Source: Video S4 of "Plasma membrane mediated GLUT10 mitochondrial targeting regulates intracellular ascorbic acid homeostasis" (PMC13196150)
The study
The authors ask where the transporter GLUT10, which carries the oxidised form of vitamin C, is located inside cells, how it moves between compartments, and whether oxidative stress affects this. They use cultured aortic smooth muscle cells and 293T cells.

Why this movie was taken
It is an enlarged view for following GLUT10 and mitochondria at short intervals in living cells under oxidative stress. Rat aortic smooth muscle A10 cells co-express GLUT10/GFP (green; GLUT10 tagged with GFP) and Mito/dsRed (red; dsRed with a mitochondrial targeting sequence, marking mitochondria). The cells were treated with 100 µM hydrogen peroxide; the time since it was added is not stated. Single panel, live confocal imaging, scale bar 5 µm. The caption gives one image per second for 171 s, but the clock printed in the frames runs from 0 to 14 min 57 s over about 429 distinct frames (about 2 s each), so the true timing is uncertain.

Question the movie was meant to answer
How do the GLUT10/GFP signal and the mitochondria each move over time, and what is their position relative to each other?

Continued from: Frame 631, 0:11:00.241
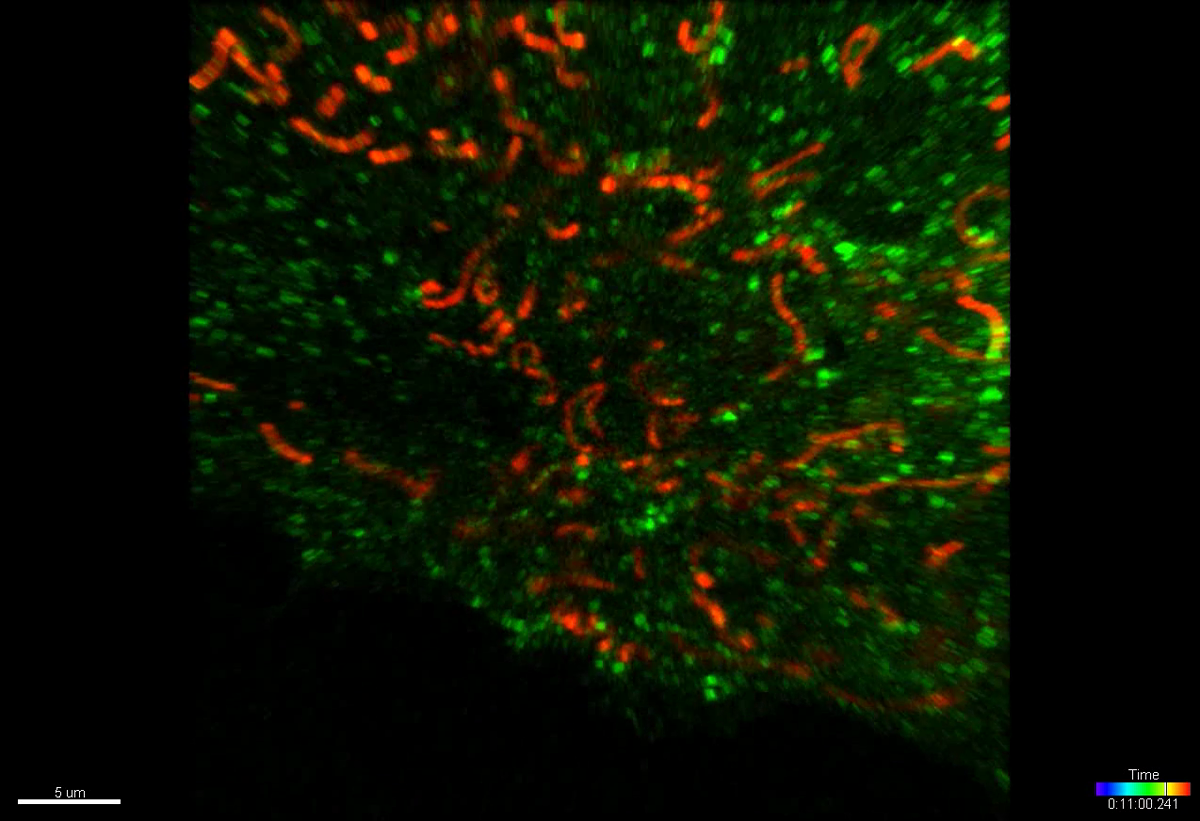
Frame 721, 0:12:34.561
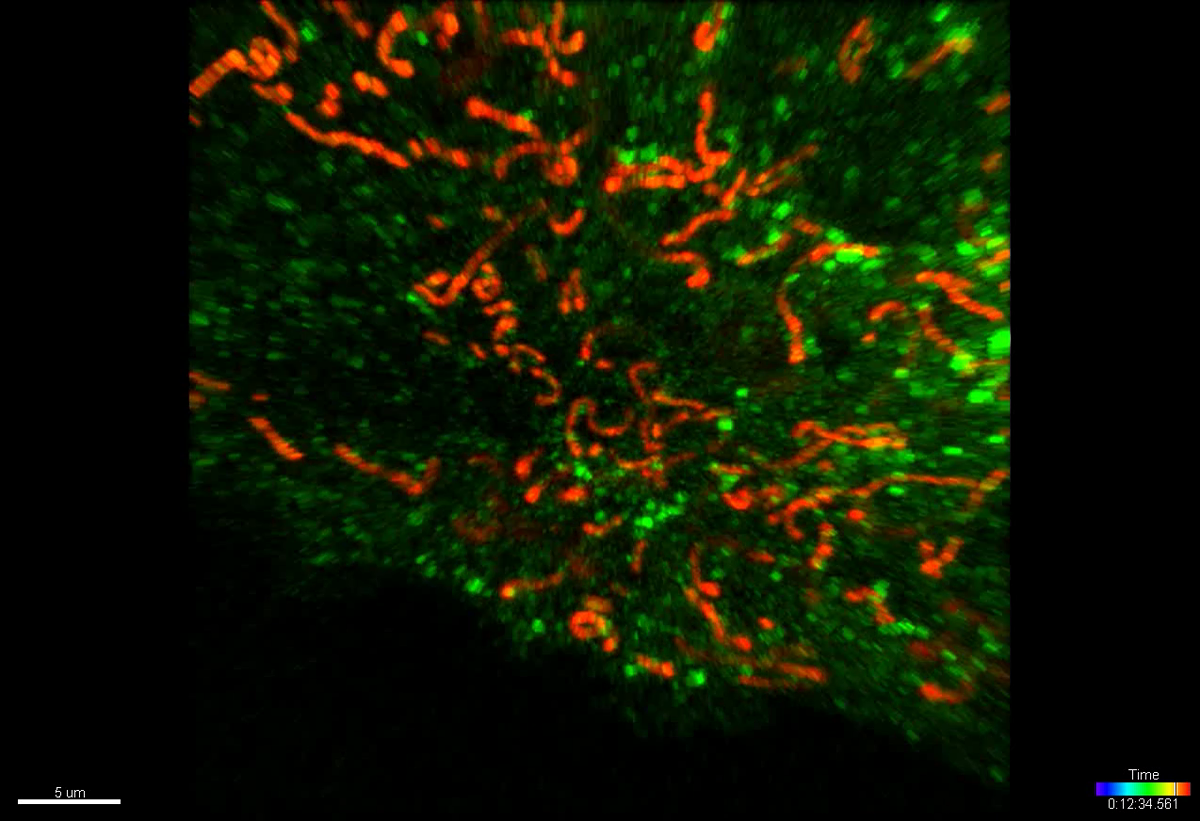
The mitochondrial cluster meets its large GLUT10 body again. The cluster coils compactly beside it by about 12:03, then from about 12:05 extends an arm that runs along the body and overlaps it to the end. The mitochondrion does the reaching, with an arm about two microns long in some six seconds, while the GLUT10 body moves little; smaller GLUT10 spots line up beyond it. Release and re-contact fit a reversible tether or local confinement; overlap still cannot show transfer.

The thin tubule below rejoins nearby cluster pieces by about 11:31 and straightens. Its lower foot draws in, leaving a GLUT10 body at its end, so that side pairing persists through reshaping.

In the upper group, the arched mitochondrion and diagonal rod lie apart by 11:31, so their earlier junction was probably end-to-end contact or a brief fusion. A row of GLUT10 spots now lies along the straight tubules there. Nearby, a vertical tubule reaches down to this network by about 12:03. By the end, its lower part stays with the network across a gap from its upper piece. This resembles a mitochondrial segment changing partners, probably motor-driven, though an out-of-focus bridge is possible.

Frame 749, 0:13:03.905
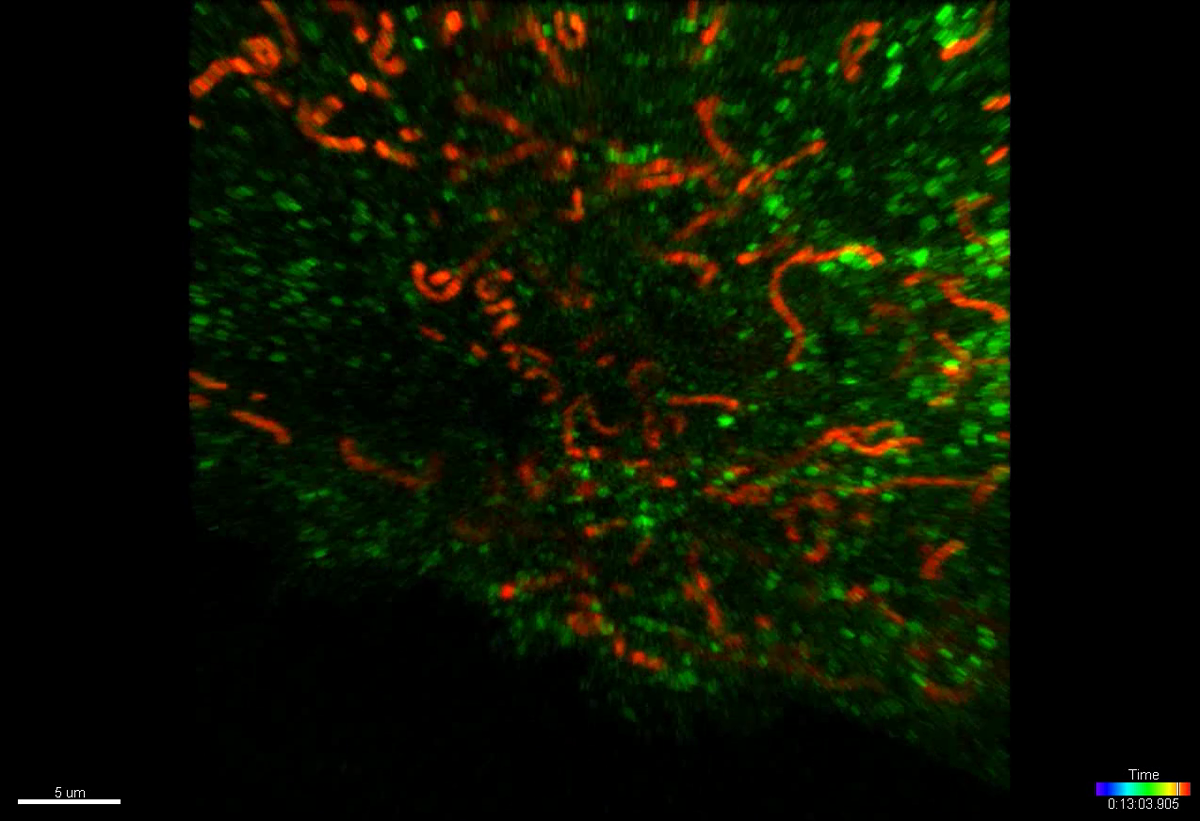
The mitochondrial cluster and the thin tubule below it now read as one continuous strand, while the large GLUT10 body stays on the cluster's arm. The arm straightens and its join to the tubule becomes smooth by about 12:55, then holds as a sharp S-shaped curve. Fusion would explain this, but end-to-end contact brought into focus would look the same. GLUT10 overlap persists throughout, so the renewed contact is not a brief collision. It still fits tethering or confinement and does not show transfer.

In the central group, the branch tip accompanied by a GLUT10 body separates from its neighbours by about 12:55 and ends as a lone rod. The body keeps beside that tip, favouring attachment to this piece, though fission is uncertain because the neighbours are dimming.

In the upper group, the vertical tubule's lower end swings over and meets the diagonal rod by about 12:49, probably through cytoskeletal pulling. This supports partner switching over stable division. Late fading of central and marginal mitochondria is probably focal.

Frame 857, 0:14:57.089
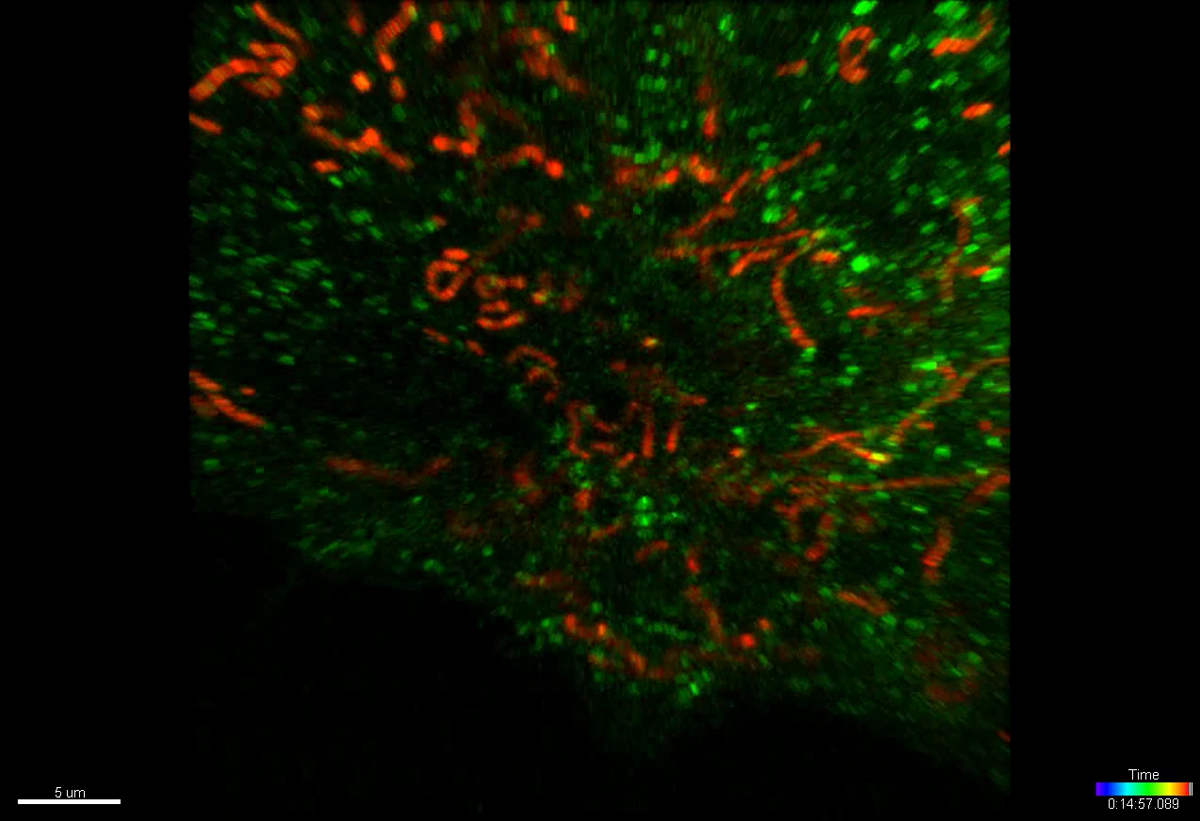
A mitochondrion next to the S-shaped strand sends out a thin, straight tubule: from about 14:01 it grows roughly 3.5 to 4 µm in some 20 s by the clock and crosses the strand's upper end. GLUT10 lies along it at 14:11, a GLUT10 spot ahead of its tip seems to move on in the same direction by 14:24, and GLUT10 overlaps its outer end until the end. In other cells KIF5B, a kinesin, pulls such tubules along microtubules (PMC7478960); here a shared track is a guess, and overlap is not transfer.

The strand and its large GLUT10 body part company again, so neither the apparent fusion nor the overlap was permanent. GLUT10 still overlaps the cluster's arm at about 13:41, but by 14:00 the arm is shorter and the body lies just beyond its tip. By 14:19 the arm is a separate short rod, and the body stays near it to the end. The break could be fission, but end-to-end partners separating would look the same. A GLUT10 body sits at the thin S-shaped tubule's lower tip, fitting docking.

In the upper group, the vertical tubule leaves the diagonal rod by 13:41, while a lower rod lines up with that rod by 14:38, more partner switching. Peroxide's role remains untested.

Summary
GLUT10 can supply dehydroascorbic acid to compartments that reduce it to ascorbate. In this A10 cell, GLUT10/GFP occupies many small mobile compartments and a few larger bodies, mostly separate from mitochondria; the densest GLUT10 lies beside the nucleus, outside this field. Small carriers turned over faster than mitochondria, though about a third of dim puncta still had a punctum in place after 17 s, twice chance.

A large GLUT10 body stayed against a mitochondrial cluster until about 8:40, sliding about a micron along it and back, then moved away, was overlapped again by a growing arm from about 12:05 to 13:54, and separated by about 14:00. Reversible tethering or local confinement could explain this.

Mitochondria coiled, straightened, sent out thin tubules and exchanged end-to-end partners, probably through cytoskeletal forces. Some junctions and breaks may be fusion and fission, but none is proven. The banded breakup at 1:47 was an imaging disturbance, reversed by 1:49. Apparent mitochondrial pieces shortened by about a fifth, from 2.1 to 1.6 µm on average, but only by about 7% in the wider view of the same cell. Focal drift and fading signal could cause this, so mild fragmentation is neither shown nor excluded. Clock times may overstate durations about fivefold.

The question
The movie answers this partly. Small GLUT10 carriers rearrange quickly, but their speeds and paths cannot be followed. Larger GLUT10 bodies move slowly and linger near mitochondria. Mitochondria mainly bend, swing and change partners locally, with limited net travel.

Most GLUT10 signal is separate from mitochondria from start to end. About 25% of GLUT10 spots lie within 0.25 µm of a mitochondrion, against 22% when the spots are shifted by a few microns, and the brightest bodies show no excess (24% against 25%). So association across the field is close to chance, and the case for attachment rests on a few lasting pairs: the large body (0:00, 3:19, 12:34), the body in the cup-shaped mitochondrion's angle (1:05 to 3:19) and the spots at the upper-group junction. Overlap could be contact or stacking in depth, and no transfer into mitochondria is shown. Another movie of this study, imaged hourly to 6 h, shows mitochondria rounding up and overlapping more with GLUT10 over hours, so these minutes may be too short. Without an untreated comparison, the movie cannot assign any of this to peroxide.

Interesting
1. The large GLUT10 body slides along, leaves and re-meets the same mitochondrial cluster. This could be a releasable contact site, perhaps with an endosome or lysosome; in human neurons lysosome contacts with mitochondria last about 88 s (PMC7985376), close to this first contact if the caption's timing is right. I am fairly sure of the changing proximity, less of the body's continuous identity, and unsure of tethering. Compartment markers, a split-fluorescent contact reporter and fast volumetric imaging would test it.

2. Mitochondria send out thin arms where GLUT10 already sits: from a bend holding GLUT10 spots at about 5:56, along the large body at 12:05, and beside GLUT10 spots at 14:01 to 14:24. Arms and carriers might share a microtubule or ER strand; in other cells KIF5B pulls thin mitochondrial tubules, mostly from ER contacts (PMC7478960). Confidence is low: GLUT10 on the 14:01 path was barely above that on parallel lines, and I followed conspicuous examples. Image microtubules and ER, and compare growing arms with randomised paths.

3. Mitochondria form hooks and loops that often reopen; the inner end of one upper-group tubule is hooked at 9:53 and ring-like at 14:57. This may be bending strain or cytoskeletal pulling rather than fission. Confidence is moderate for reshaping and low for cause. Volumetric imaging with untreated, nocodazole and DRP1-inhibited cells, plus matrix photoactivation, would separate folding from division.

